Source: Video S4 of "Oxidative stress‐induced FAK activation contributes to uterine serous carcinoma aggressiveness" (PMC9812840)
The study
The authors compare tyrosine kinase activity in two types of endometrial cancer, then use cultured cells, spheroids and mouse grafts to test what focal adhesion kinase (FAK) and reactive oxygen species do in growth and migration.

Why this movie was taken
It is a control recording of ARK-1 cells, a human uterine serous carcinoma line, probably the untreated reference for cells given 50 or 100 µM hydrogen peroxide (Videos S5 and S6). Video S1 has the same caption, so which control set this file belongs to is not fully certain. Cells were seeded sparsely in a 96-well plate, left to attach for 24 h, then filmed with a 20× objective. The methods state one image every 20 min for 20 h; this file has 54 frames and no printed clock or scale bar. It is a single greyscale panel, with no fluorescent marker described. In the analysis, nucleus centres were tracked by hand in cells that stayed in view and did not divide.

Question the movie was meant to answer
How do individual ARK-1 cells behave and move without treatment, and how far and how fast do they travel?

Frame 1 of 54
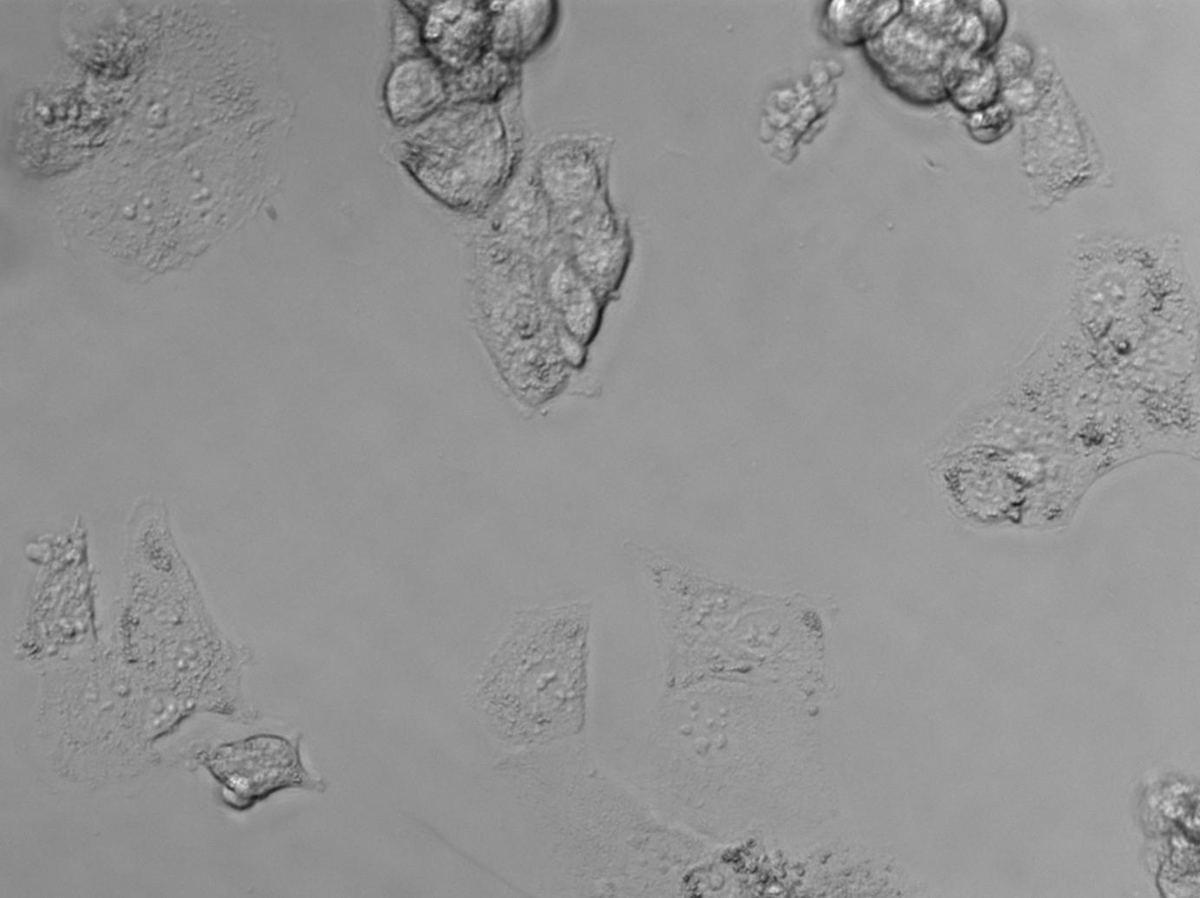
ARK-1 cells are epithelial-type carcinoma cells that crawl by gripping the plastic. Actin polymerisation pushes out a thin lamella, integrins anchor it at focal adhesions, and actomyosin contraction pulls the nucleus and rear forward. In other adherent cells, FAK works with Src at these adhesions to drive their turnover, and hydrogen peroxide can alter that signalling. This movie, probably the untreated reference, should show how far the cells travel without added oxidant.

After a day of attachment, the population is mixed. Many cells are firmly spread, so flat that their margins barely stand out in this unlabelled relief contrast, while their nuclei still show several prominent nucleoli, a common feature of serous carcinoma cells. The joined group at the right has a smooth, inward-curving free edge, the shape expected where contractile tension is strung between anchored points. Granules and vesicles crowd around its nuclei; their identity cannot be told without a marker.

Other cells stay stacked in thick, rounded clumps at the top, perhaps holding to neighbours more than to the substrate, or poorly viable. A compact, thick cell at the lower left has drawn-out, pointed attachments, so it is either still spreading or partly retracted. One frame cannot show which cells are moving, or in which direction.

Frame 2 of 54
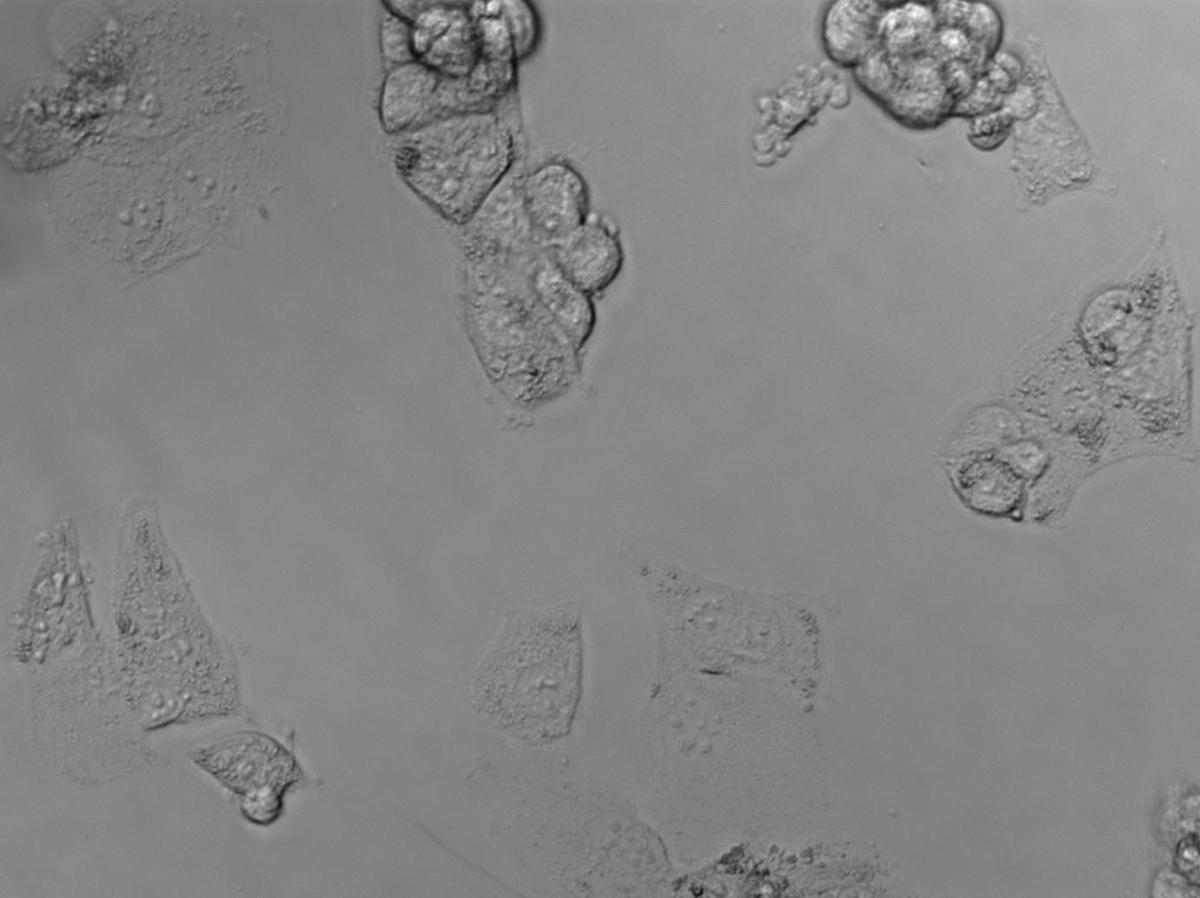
Cell shape is changing much faster than cell position. Over roughly 20 minutes, several ARK-1 cells pull in and thicken while the well-spread cells almost hold their ground; most of their small displacement is shared with specks on the plastic, so it is probably stage drift.

In the right-hand group, the upper cell gathers into a rounded, sharply outlined body, and the margin above it draws into a single point. The inward-curving edge below persists, so its anchors still bear tension. Cells along the side of the central cluster also swell from flattened profiles into near-spheres. Rising cortical actomyosin tension with partial adhesion release would explain both. This could be entry into mitosis, in which cells round up, or simple retraction; no condensed chromosomes are clear enough to decide.

The compact lower-left cell now carries a larger rounded bulge at one end, probably a bleb pushed out by internal pressure, rather than spreading as a broad lamella.

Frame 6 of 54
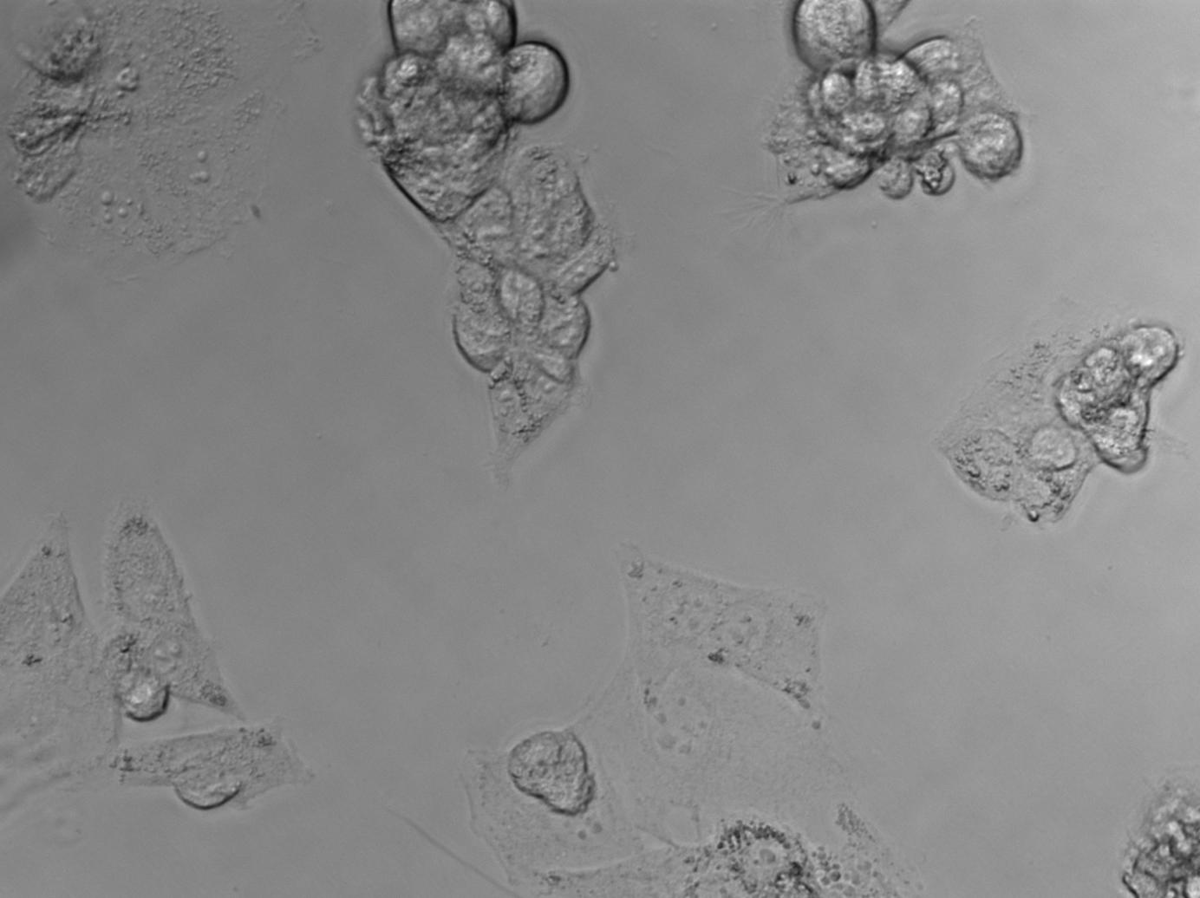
One ARK-1 cell divides over these roughly 80 minutes. The lone spread cell beside the lower-centre group gives up its flat footprint within one interval and becomes a smooth sphere, stays round in the next image, pinches into two lobes, and is now a compact pair still pressed together. In other cells, mitotic rounding comes from adhesion disassembly plus a stiffening actomyosin cortex, and a contractile ring then splits the cell. Under the tracking rule this cell would be left out.

Elsewhere, rounding is mostly reversible retraction. The right-hand group's outer anchors give way, and its tensed margin recoils into a lobed mass within about 20 minutes, while its lower cells flatten again. The swollen cells beside the central cluster also re-flatten without clear division, so mitosis is now less likely there.

Spreading continues as well: the blebbed lower-left cell flattens and lengthens. The beaded cell near the upper-right clump spreads against it with fine fibres, evidence that a blebby surface does not mean death here.

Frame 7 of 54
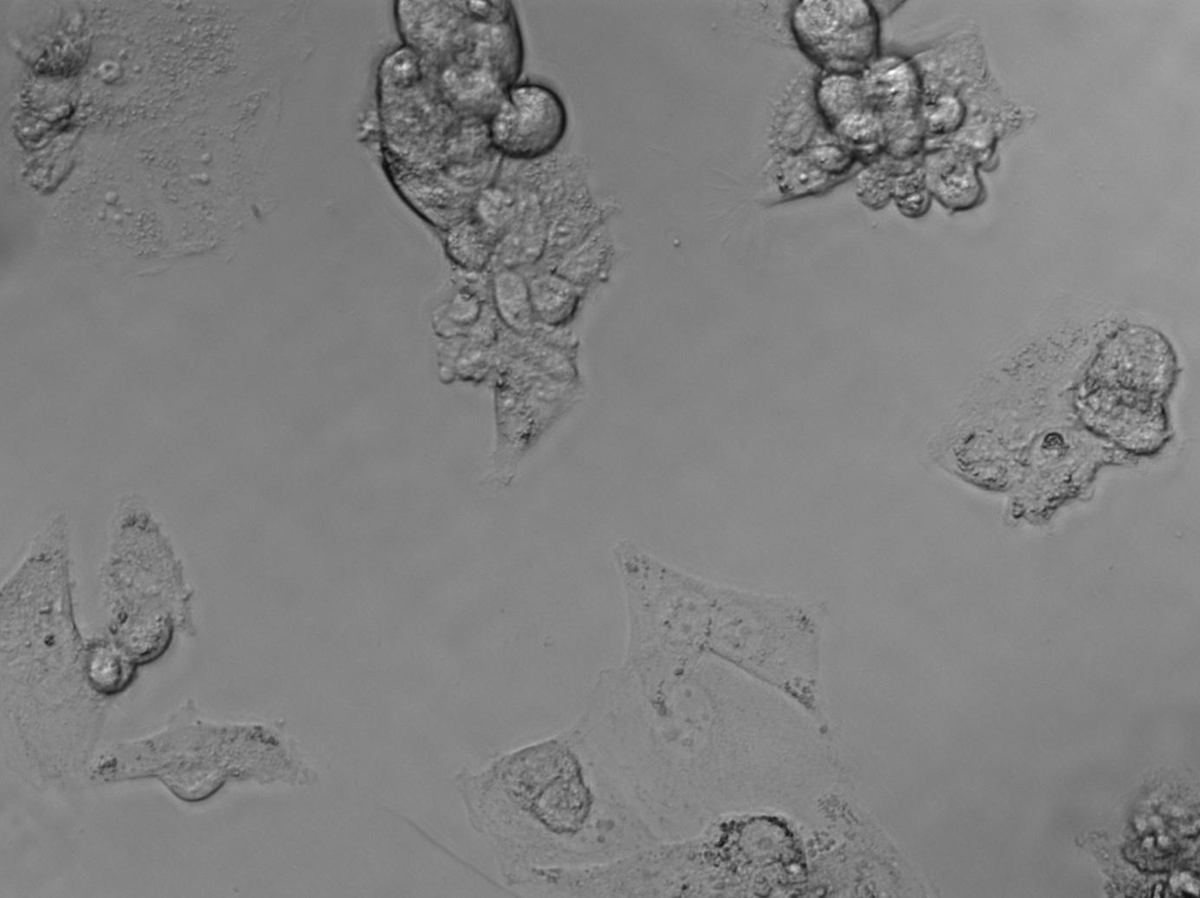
Cells that rounded are spreading again while others let go, so the population stays in shape turnover with little net travel. The divided pair in the lower-centre group loses its thick, dark outline within about 20 minutes and settles as two low, granular bodies still touching. Daughters probably rebuild adhesions as cortical tension falls after division.

In the lower left, the elongated cell gives up its long pointed attachment and shortens sharply toward its rounded body. That speed fits adhesion release followed by elastic and actomyosin recoil, the rear-detachment step of crawling, although the cell gains little ground here. Its lower neighbour instead pushes out new points.

In the right-hand group, the recoiled mass relaxes into two broad bodies, and the smooth margin below it turns ragged with small protrusions, suggesting edge tension has dropped and actin-driven protrusion has resumed. A dark ringed inclusion now marks one lower cell; without a marker, it could be a vesicle or debris. Bulging cells in both upper clusters also flatten, supporting reversible rounding.

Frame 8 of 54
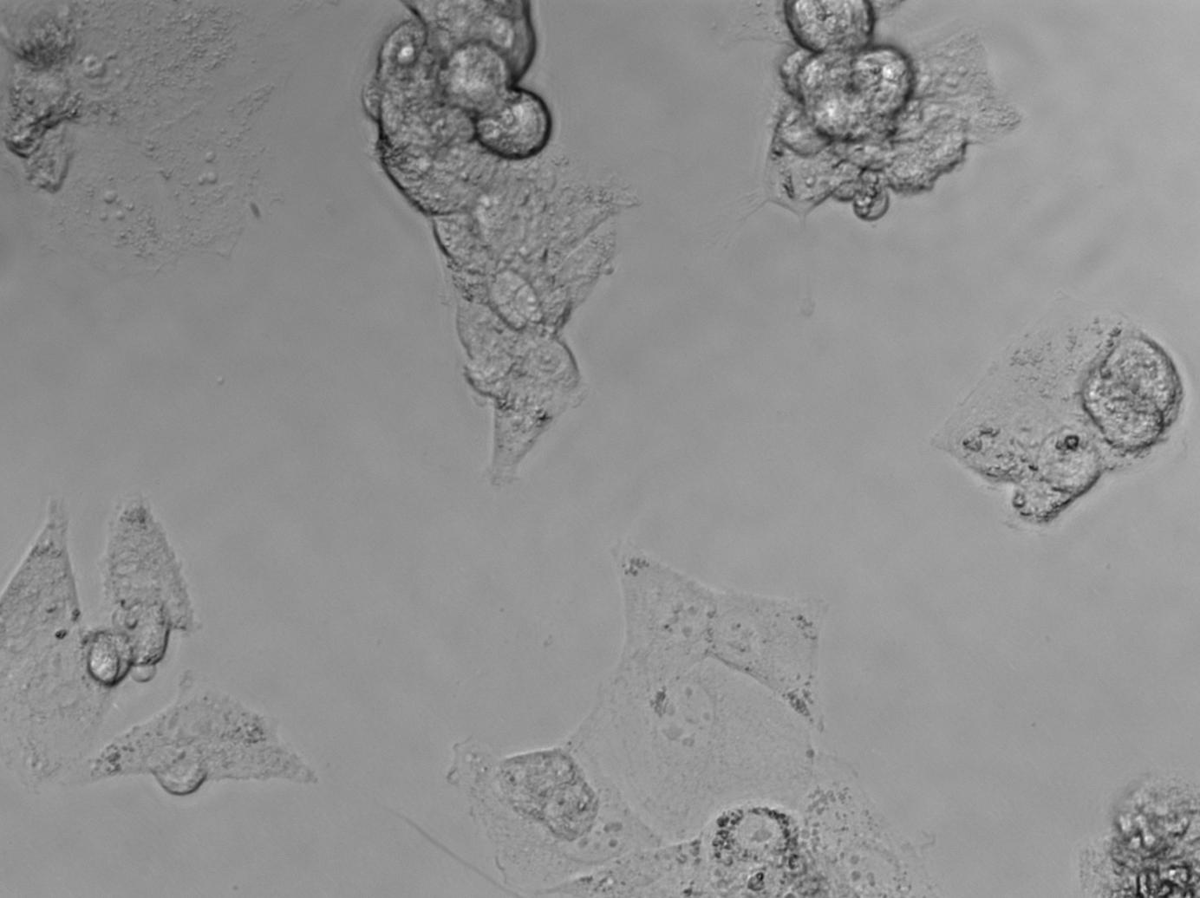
Contraction and spreading alternate within single intervals, so cell outlines change far more than cell positions. In the right-hand group, the two broad bodies draw together into one compact mass with a smooth, dark rim, while the ragged lower margin pulls into a nearly straight edge with small blebs at its tip. Actomyosin tension has probably risen again, so the relaxation I described last time was brief. The ringed inclusion persists and shifts slightly with its surroundings, which favours something carried by the cell over debris on the plastic.

Other cells gain contact with the plastic. The lower-left neighbour broadens into a flat triangle as its bulge shrinks, and the blebbed lower fringe of the upper-right clump merges into a thin, ragged sheet. The central cluster's lobed tail becomes smoother and narrower while a flank pushes out a point, suggesting local protrusion balanced by contraction elsewhere.

The divided pair remains together, and the flat lower-centre cells barely move.

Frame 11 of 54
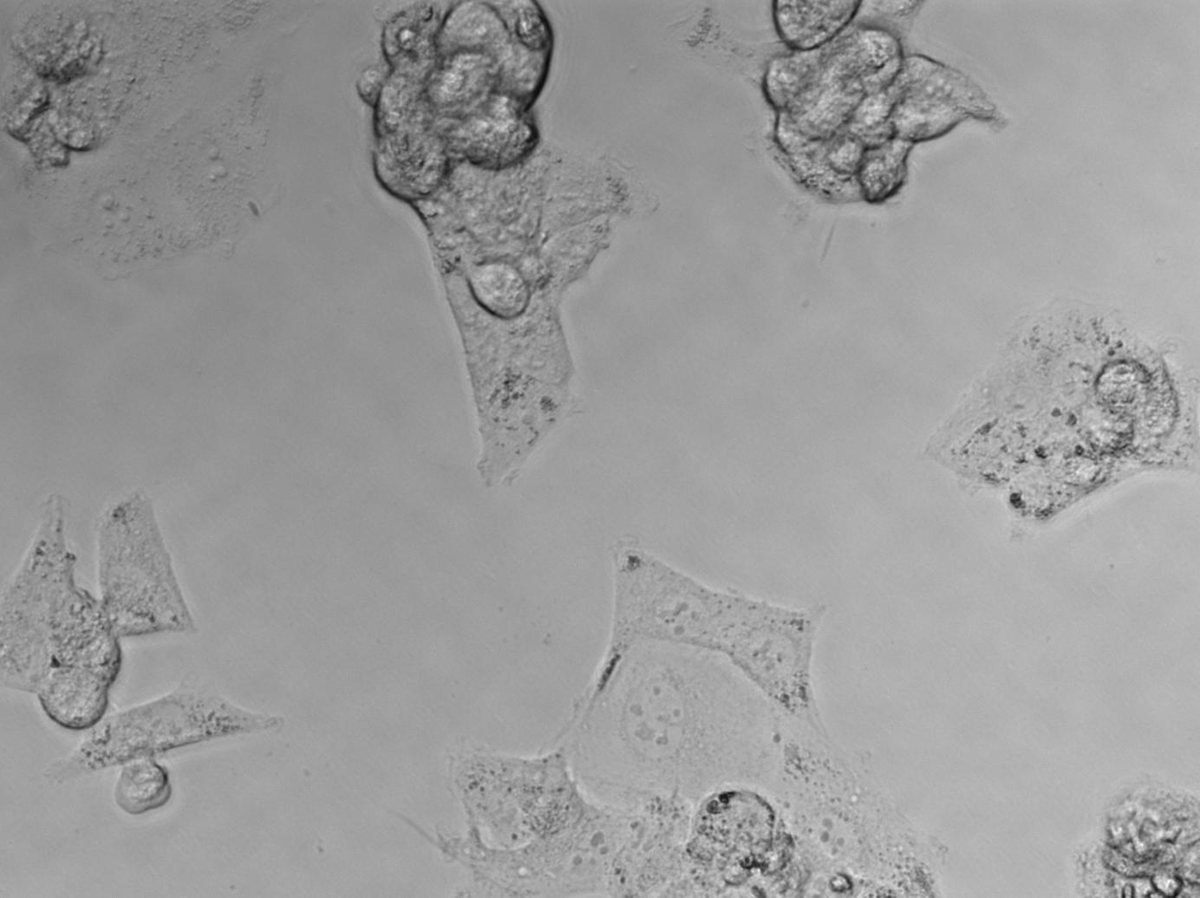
The ARK-1 cells keep exchanging compact for spread shapes, and over this hour re-spreading dominates in the right-hand group. Its compact mass tightens to a near-sphere, then within about 20 minutes flattens around two rounded bodies, and the group broadens outward. Falling cortical tension and renewed adhesion fit this; division is possible, but neither chromosomes nor a cleavage furrow is clear. Dark granules become more dispersed as the sheet thins.

The upper-right clump does the reverse: its ragged lower sheet recoils into blebs, and its outer flank later contracts to a point, so that spreading was brief. The central tail smooths into a flat sheet, while one body on it rounds up.

In the lower left, rounded material shifts from the elongated cell onto its neighbour, leaving a clean straight edge. The triangular cell's bulge now hangs by a narrow neck; it may be a separate small cell rather than the bleb I proposed. The divided pair flattens further, consistent with daughters re-adhering.

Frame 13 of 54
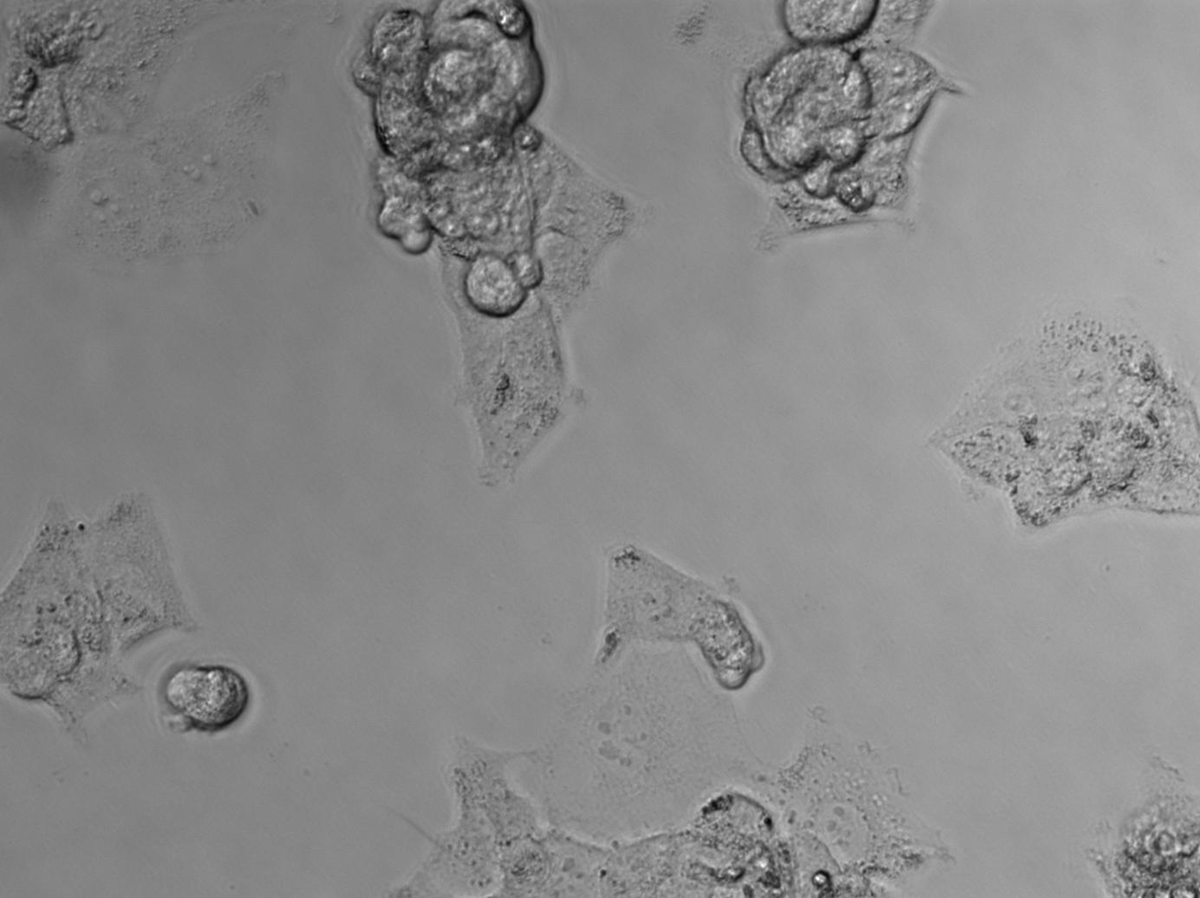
Cells that had been spread let go abruptly, while neighbours that were rounded flatten, so attachment is renewed cell by cell. In the lower left, the triangular cell withdraws both tips within about 20 minutes and becomes a sphere, still round in the next image. Adhesion release plus cortical contraction would do this, and mitotic entry is possible, but there is no clear furrow. Its necked bulge shrinks to a small lump and is then barely distinguishable, so reabsorption of a bleb is again plausible. The two cells above it spread together and close the gap between them.

Of the two cells arching over the large flat cell, one loses its corner anchors, becomes ovoid and then blebs, while its partner stays spread. This looks more like retraction than ordered division.

The right-hand group's rounded bodies flatten fully, without clear evidence of division. The upper-right clump regains a thin lower sheet, whose taut edge runs between two anchored corners; its earlier recoil was therefore reversible. The central cluster blebs along one flank as part of its tail spreads.

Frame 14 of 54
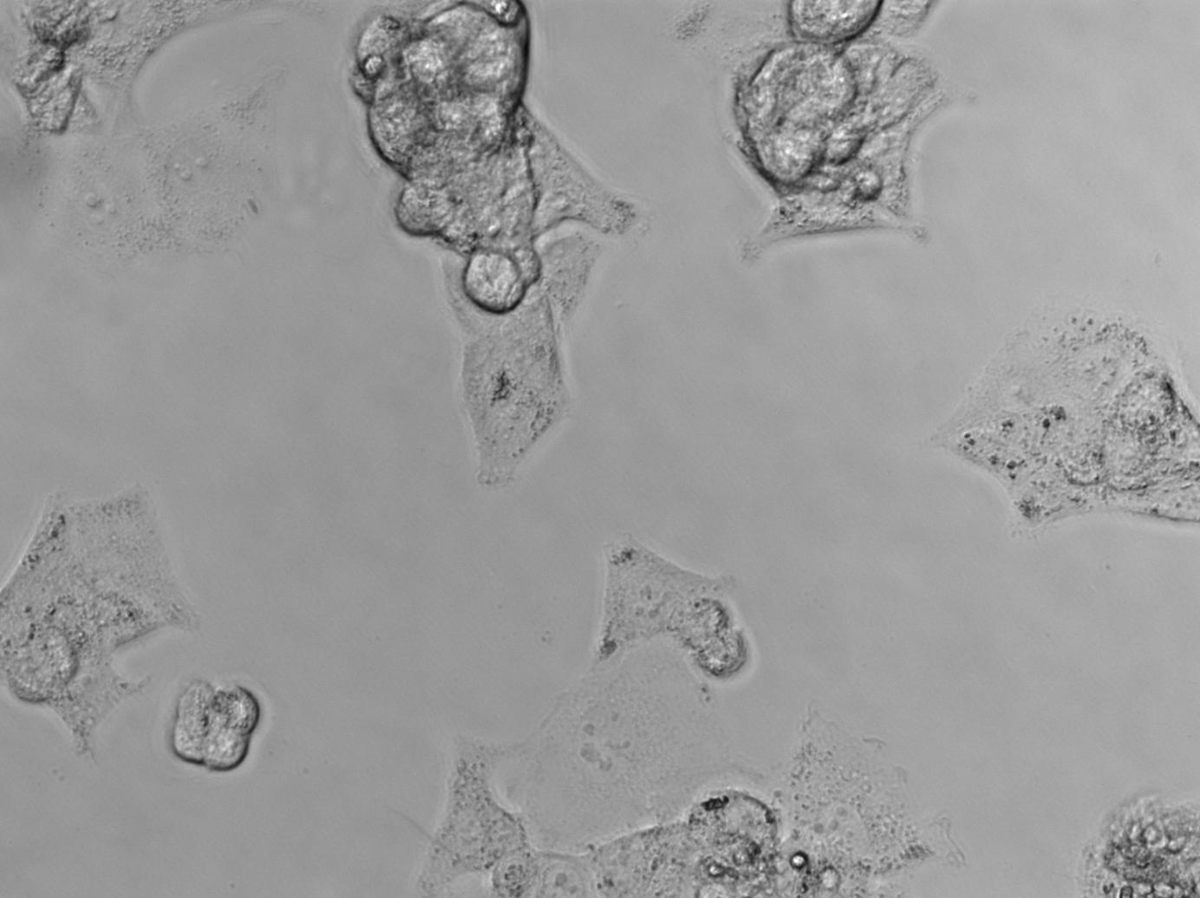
The lower-left sphere has become lobed, which is not yet evidence that it is dividing. After about two images as a rounded body, it is cut by crossing clefts into roughly four bulges. A contractile ring normally pinches one furrow and leaves two similar bodies, as in the first division, and no chromosome bars can be seen here. Blebbing driven by cortical tension fits the lobes, as do two rounded cells pressed together, since a necked bulge hung from this cell earlier; mitosis or an irregular division stays possible.

Elsewhere, blebs are absorbed and tension is redistributed across anchored sheets. The blebs on the central cluster's flank merge into a smoother lump, while its side sheet narrows to a pointed anchor with a curved gap below. The upper-right clump's lower edge is pulled into a deeper arc between its two corners, so those adhesions are holding load. The blebbed arching cell partly flattens against its partner, supporting reversible retraction. In the right-hand group, one body thickens as the lower edge smooths. The large flat cells hardly move.

